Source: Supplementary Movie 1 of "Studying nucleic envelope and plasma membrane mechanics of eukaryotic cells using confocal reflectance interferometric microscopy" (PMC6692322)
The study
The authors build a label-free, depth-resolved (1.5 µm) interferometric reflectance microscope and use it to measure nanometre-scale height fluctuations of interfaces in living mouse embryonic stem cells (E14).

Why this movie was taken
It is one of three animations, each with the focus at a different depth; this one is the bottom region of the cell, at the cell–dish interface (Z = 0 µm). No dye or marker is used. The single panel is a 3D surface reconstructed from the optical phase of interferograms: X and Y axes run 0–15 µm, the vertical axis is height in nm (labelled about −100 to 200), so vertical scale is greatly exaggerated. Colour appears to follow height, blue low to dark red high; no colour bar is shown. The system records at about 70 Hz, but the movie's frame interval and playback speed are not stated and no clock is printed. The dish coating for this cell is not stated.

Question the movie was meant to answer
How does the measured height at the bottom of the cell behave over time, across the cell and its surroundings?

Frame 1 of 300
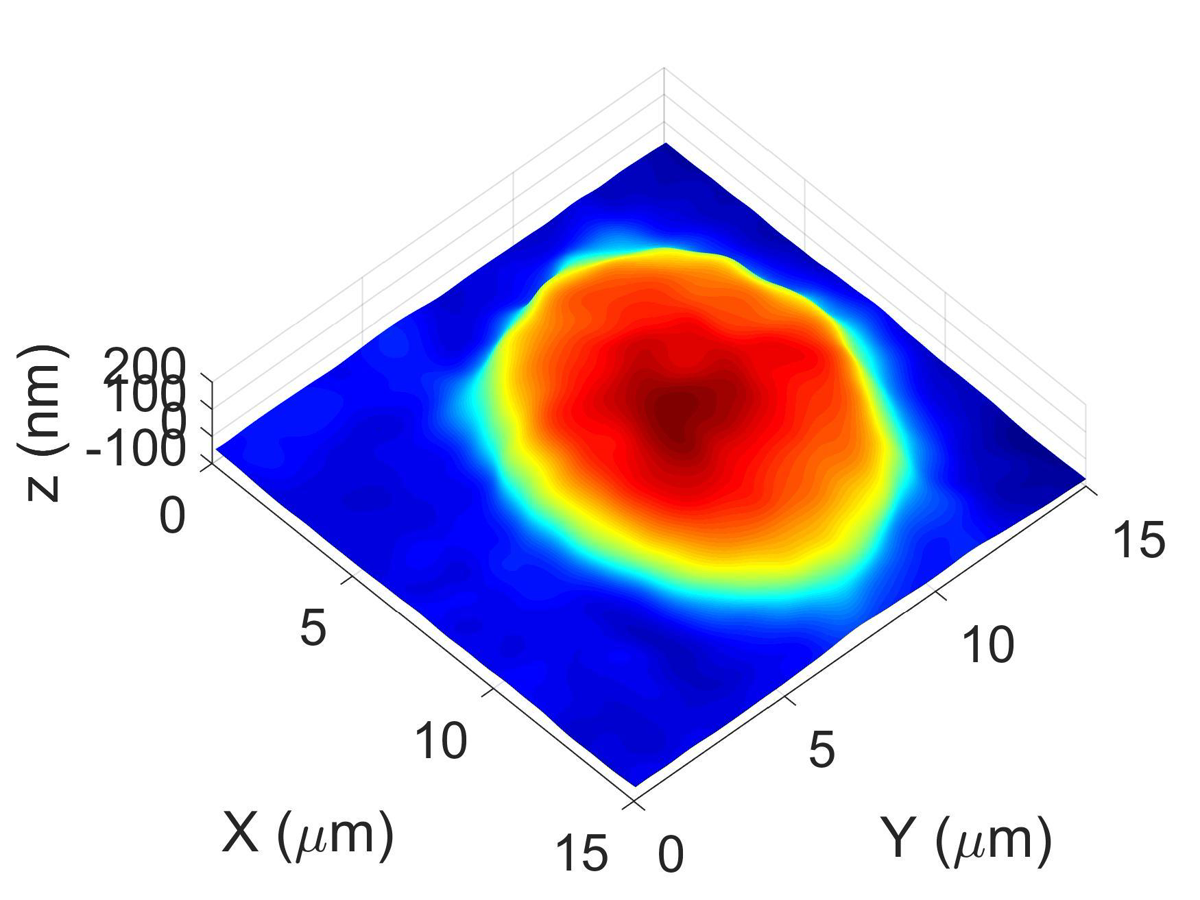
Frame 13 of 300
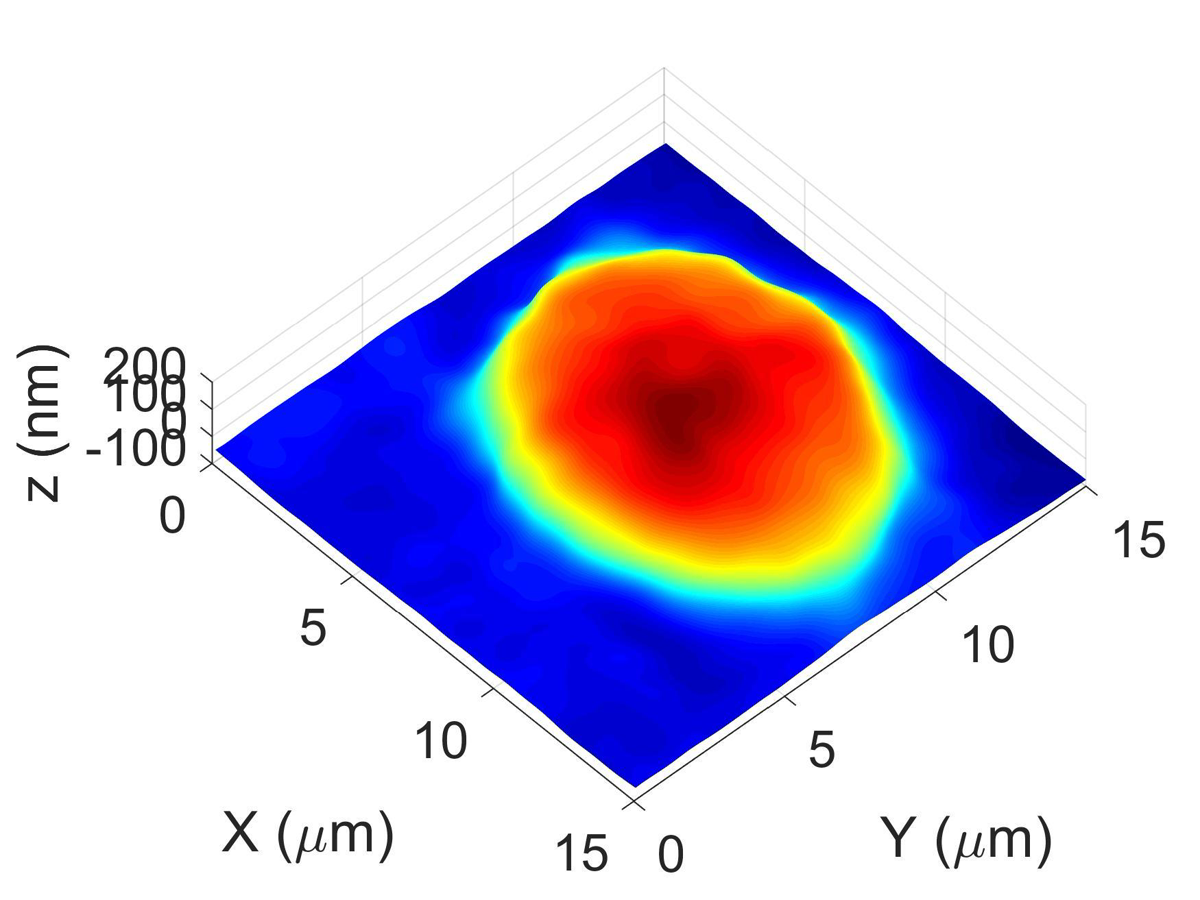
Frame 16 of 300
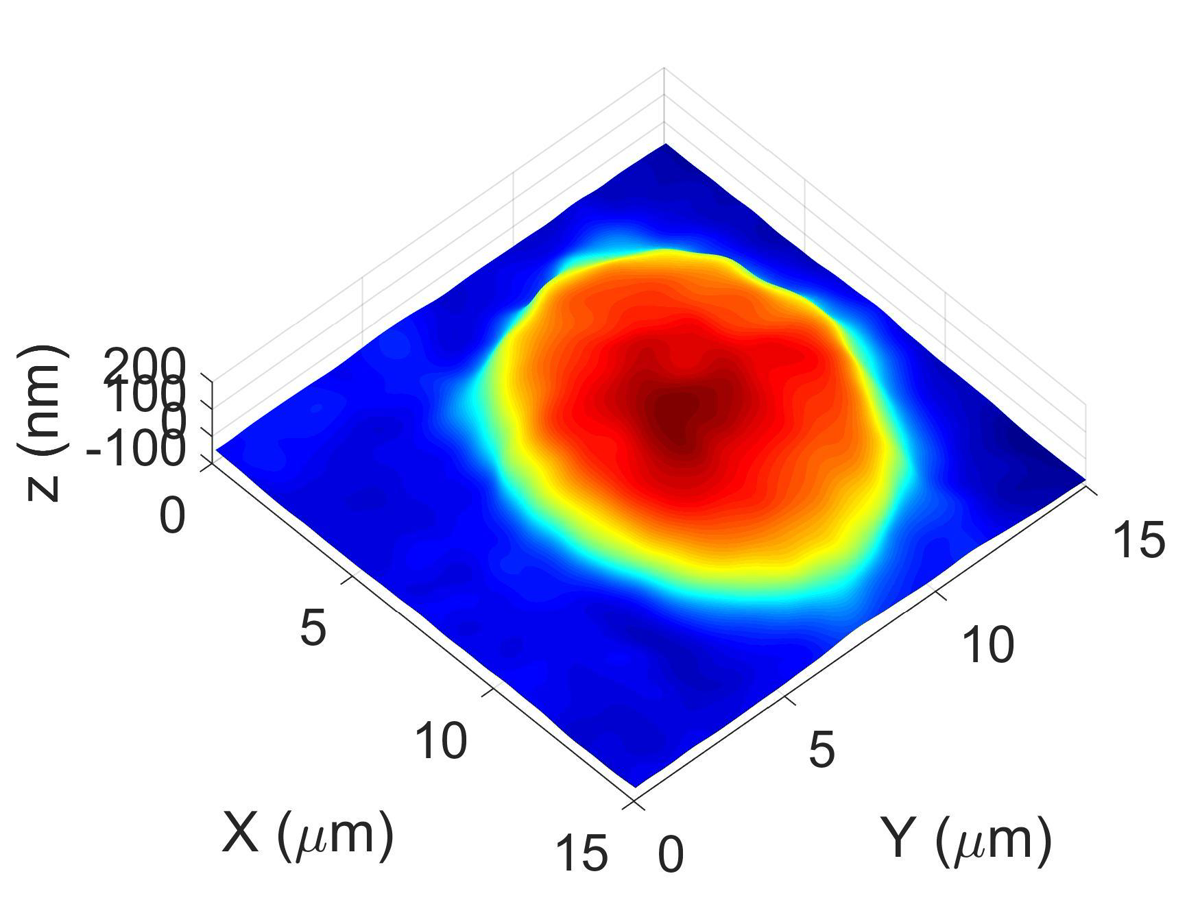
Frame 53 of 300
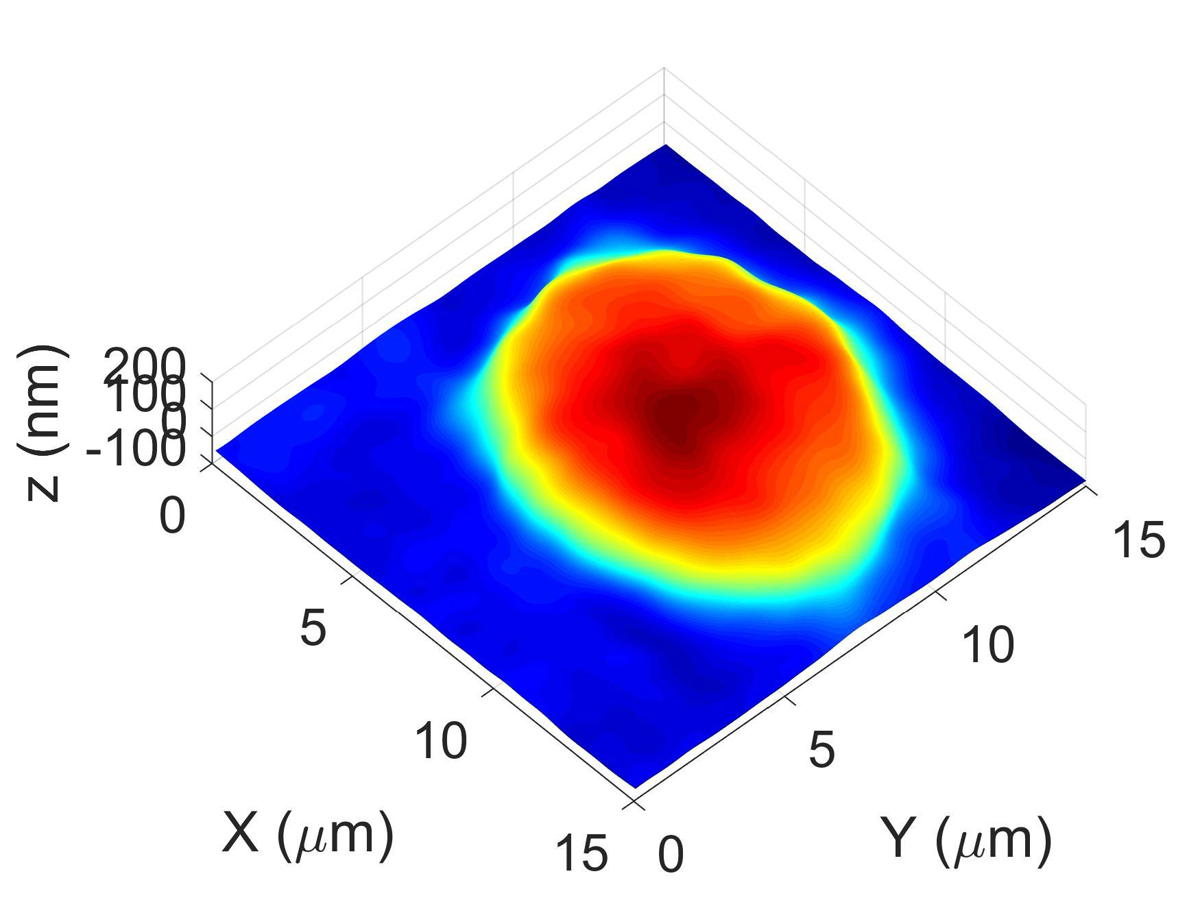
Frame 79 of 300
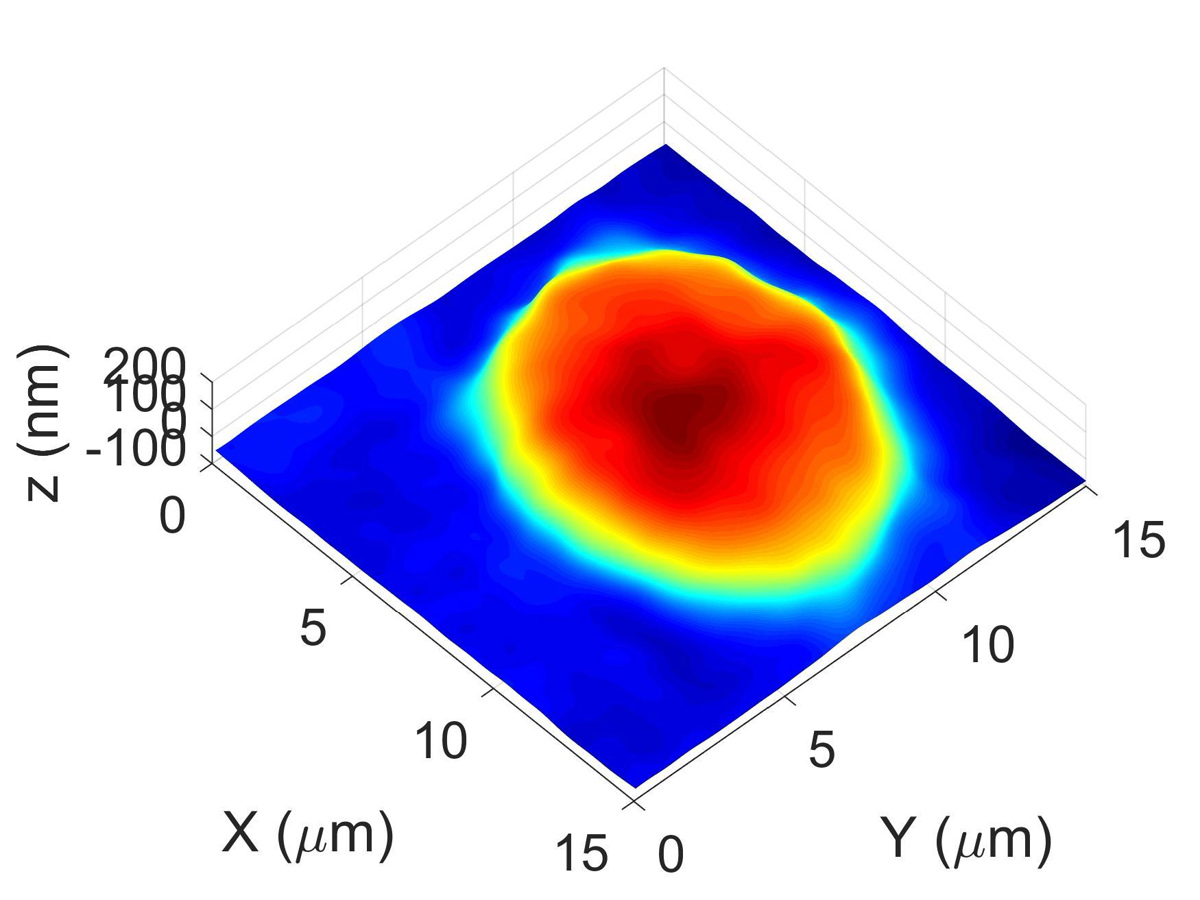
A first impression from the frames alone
The 250 nm dome at the 'bottom' plane is about the size expected of a whole-cell optical thickness map. The frames show a standing dome about 250 nm above the dish, highest centrally and falling to the margin, although an attached base should lie near the dish. If the height is phase converted with the medium's index, contents add an apparent height of about (index contrast / medium index) × thickness. With a typical contrast of 0.02–0.04, material within the 1.5 µm section adds only about 20–45 nm, whereas 250 nm needs roughly 8–17 µm of cell, comparable to a rounded stem cell's full height. So if the light crosses the cell before and after reflecting from the dish, the map could be mostly the cell's dry-mass or thickness profile. This would explain the dome, the lobes and the lack of flicker together. It depends on viewing direction and sign convention, which the background does not give. If viewed from below, contents in the section alone seem too weak, and a vaulted gap or phase from mixed reflections becomes more likely.

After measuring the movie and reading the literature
Cell-base 'height' dome may mostly be cell thickness
In the one stem cell shown, the roughly 200-nanometre dome at the bottom plane is about the size expected if light were delayed by crossing the whole cell, so it should not be taken as the underside lifting off the dish, but the direction of the light was not established and the deciding tests could not be run.

First, what could not be decided. The explanation needs the direction of the light, raw interferograms, or index matching. None was available, and only one cell shows an unmasked base (1 of 1; 0 of 2 other movies can test it).

What is seen: the base of an attached cell should lie close to its dish, yet here it appears as a dome. From the drawn axes and colours it stands 178-250 nm above bare dish, over a footprint 10.5 um across; one calibration fit would give nearer 150 nm. The reader's 250 nm is the upper end. The relative shape is steady to about 1 nm on the plateau.

That steadiness needs a warning. The bare sheet's edge moves 2.4 nm rms in unison while colours do not follow, so colour is probably rescaled each frame. Absolute dome motion is unmeasured (a check failed). The paper reports about 5 nm rms at the base, and the thickness idea does not explain it: 10 nm of plasma-membrane motion scaled by index contrast gives only about 0.3 nm.

What could the dome mean? The paper converts phase with the medium's index. Light crossing the cell to and from the dish would report thickness times contrast over medium index. With the plasma membrane at about 9 um, a contrast of 0.026-0.037 suffices, ordinary for cells. The implied 81-113 pg dry mass is plausible. A glass reflection seen from below, with a weak membrane reflection added, could give only about 4-8 nm.

Raw fringes in Fig. 2b jump by half a period at the dark rim and again inside it. That shows strong phase changes, but the net is either zero or one whole period, so it does not prove the case. One period, 199 nm, is also what an unwrapping error would add. Fig. 1 draws the objective above the dish, but the lens is a type usually used from below. A vaulted gap isolated by the correction algorithm also remains. I put the whole-cell explanation at 0.55.

A resemblance between the dome and the 'plasma membrane' relief in Movie 3 favours delay from overlying material; Movie 2 shows the opposite, so this stays weak.

The dome is in Fig. 2b, undiscussed. A reviewer questioned the conversion and the authors answered that sectioning justifies it; sectioning selects the reflecting plane but does not remove delay along the path (inference). Doubled reflection phase is known (PMC10857047). What is new is only its application to this map, which should not be read as basal topography until the light path is known.

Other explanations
1. Real vaulted gap under the base (about 0.2). For: if viewed from below, a membrane reflection isolated by the Eq. 12 correction could report a gap. Against: it would span most of the footprint, while the paper invokes focal adhesions there; no series of rings is visible inside the rim in Fig. 2b. Untested.
2. Reconstruction artefact: reference subtraction or a 2-pi unwrapping step at the low-contrast rim (about 0.15). For: 2 pi equals 199 nm, close to the dome, and the fringe evidence is compatible with a net zero shift. Against: the map is smooth with internal lobes. Untested without raw data.
3. Raw mixing of glass and membrane reflections seen from below (about 0.05). With glass 1.515 and cell 1.36-1.38 the phase is at most 0.14-0.26 rad (4-8 nm, by hand) against 5.6-7.9 rad.
4. Cell contents within the 1.5 um section only (about 0.05): 30-42 nm at the required contrast, too small.

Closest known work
Nearest opened: PMC10857047, a reflective holographic microscope used on transparent living plant cells. It states that the measured phase is twice the expected value and converts its micro-lens phase with the index difference between sample and medium. Same: a reflection phase carrying transmitted thickness. Differs: no confocal section, no cell base, no membrane-height claim. PMC6692322 (opened): the source; same dome, no thickness reading. Not opened (abstracts only): PMC10081331, confocal interferometric scattering of the nuclear envelope; PMC6795907, epi-illumination phase imaging. Hu and Popescu 2017, cited by a reviewer, was not read. What is left as new: only the application of this known principle to this published bottom-plane map.

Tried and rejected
Repeated or spliced frames: none. Raw glass-membrane mixing and section-limited contents: too small by hand calculation. Colour alone as a flicker measure: rejected, since colour does not follow the sheet's movement. Direct tracking of dome motion and its 5 nm positive control: failed from lack of memory, no calls left to repeat. A same-pattern test against Movie 2 came out negative. Searches for an mESC refractive index, a basal gap or an identical critique gave none.

